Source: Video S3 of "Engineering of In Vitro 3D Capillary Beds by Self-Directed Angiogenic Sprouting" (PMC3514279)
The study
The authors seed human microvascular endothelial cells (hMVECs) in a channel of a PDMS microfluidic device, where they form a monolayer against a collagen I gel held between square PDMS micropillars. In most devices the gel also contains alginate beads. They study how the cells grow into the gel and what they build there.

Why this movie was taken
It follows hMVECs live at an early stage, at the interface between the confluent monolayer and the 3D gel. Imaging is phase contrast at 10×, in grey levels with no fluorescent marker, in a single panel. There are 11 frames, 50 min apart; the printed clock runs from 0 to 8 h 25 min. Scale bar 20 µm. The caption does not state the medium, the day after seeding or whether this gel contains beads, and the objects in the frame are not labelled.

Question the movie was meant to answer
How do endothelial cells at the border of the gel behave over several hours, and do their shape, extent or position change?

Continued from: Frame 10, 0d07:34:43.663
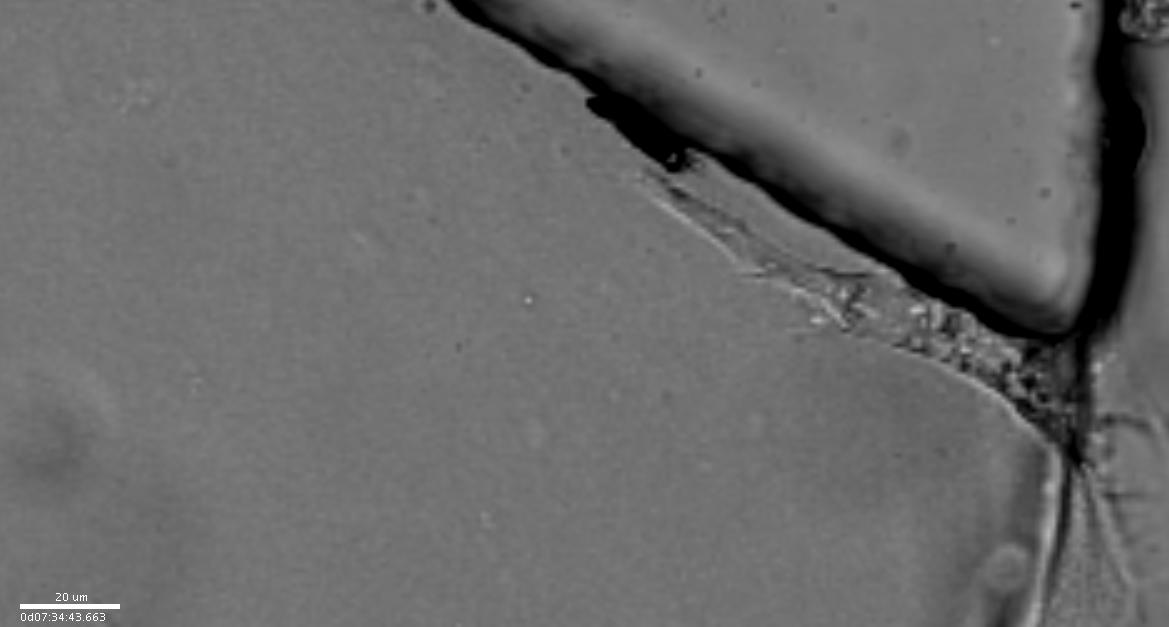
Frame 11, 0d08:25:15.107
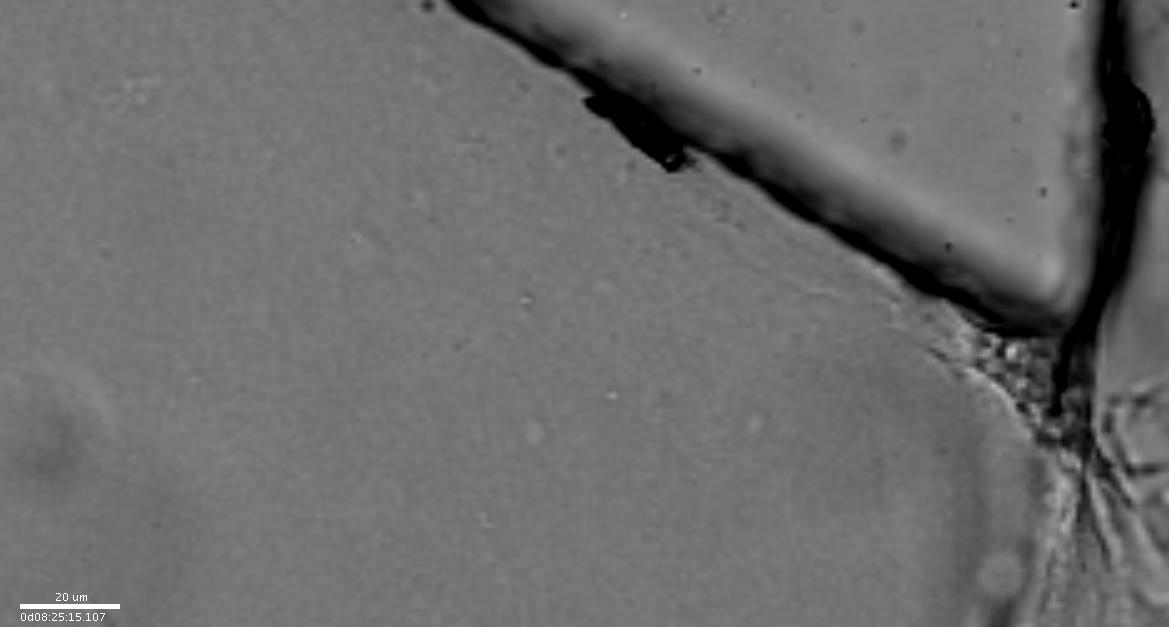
The endothelial cell ends the movie by withdrawing most of its excursion. Its wall-parallel process, which reached about 90 µm from the corner, has shrunk to a granular stump of roughly 30 µm. At nearly 1.2 µm/min this is the fastest net withdrawal seen, so distal adhesions probably failed together and actomyosin hauled the cytoplasm back. Faint lines still run along the pillar where the process lay, much like those left there at 0:50. They could be retraction fibres, a very thin remaining sheet or a track in the collagen. Fixed specks nearby stay sharp, so lost focus does not explain the fading.

At the border, the smooth edge has become a broad, rough band. The strands below the corner, already convergent since 5:03, have been joined by angular outlines behind the border, and their junction lies another 2–3 µm toward the monolayer. Cells may be bunching under tension there. Over 8 h 25 min the process reached about 115 µm, along the wall at 5:53, but finished shorter than its starting 80 µm. This border therefore shows repeated, reversible exploration without stable invasion by the end, and no demonstrable lumen.

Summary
Border endothelial cells probe the collagen gel from a rear held near the pillar corner. Actin-driven protrusion probably extends them, integrin adhesions probably hold the tips, and actomyosin probably hauls them back when adhesions fail; none of these molecules is labelled here. One process, from one cell or several overlapping, reached about 80 µm at 0 h, withdrew to about 40 µm by 0:50 and had regrown to nearly 60 µm by 1:41. It forked and reached about 105 µm at 2:31, then paused at 3:22. By 4:12 a second branch ran along the pillar while the gel-pointing arm persisted. From 5:03 to 5:53 granular, vacuole-rich cytoplasm moved forward behind the fork and the wall branch reached about 115 µm, the farthest of the movie. The wall branch shortened by 6:44 and partly re-extended by 7:34 as the gel-pointing arm withdrew. By 8:25 a granular stump of about 30 µm remained. The process therefore cycled between advance and retreat, at net rates up to about 1.2 µm/min. In zebrafish brain, sprouting tip cells likewise extend and retract protrusions in several directions before they migrate toward a target (PMC12702683).

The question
The movie answers partly. Shape and extent clearly change: the process is a spindle at 0:00, forked at 2:31, two-branched from 4:12 to 6:44, and a stump at 8:25. Its reach rises from about 80 to 115 µm and ends near 30 µm, with an earlier withdrawal at 0:50. Position also changes, but reversibly: the tips move far, cytoplasm shifts forward and back, and the tissue junction just below the corner lay about 9 µm further toward the gel at 5:03–5:53 than at the start, then returned by the end. No cell body is seen to settle in the gel. Cell number, nuclei and lumens cannot be resolved without labels, 50-minute gaps hide faster events, and this is one site beside a pillar.

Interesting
1. The endothelial cells seem to reuse a route. Faint lines and specks mark the vacated path at 0:50 and again at 8:25, and the wall branch grew along that path between them. Remodelled collagen or retraction fibres might guide regrowth, or the wall alone might; the 2:31 outgrowth took another direction. Confidence: moderate for the residue, low for guidance. Test: collagen reflection imaging with a membrane label, plus MT1-MMP inhibition.

2. The two branches seem to compete. The wall branch grew as the gel-pointing arm's web collapsed, shortened while that arm kept its reach, and extended again as that arm withdrew. At 5:03 both fronts grew, so the exchange is not strict. They could share limited actin or membrane, or belong to two cells. Confidence: low to moderate for the pattern, low for the cause. Test: mosaic membrane labels, LifeAct and faster imaging, then local Rac activation in one branch.

3. The border and the process seem mechanically linked. The junction below the corner tended to lie nearer the gel when the process was long, and moved about 11 µm back toward the monolayer from 5:53 to 8:25 as it shortened. The process might pull the border forward, or neighbours might pull the cell back through junctions. The strands had already converged by 5:03, so convergence alone did not trigger the retraction. Confidence: low, since 11 frames at one site do not show which moves first. Test: VE-cadherin imaging, laser cutting of strands and myosin inhibition.

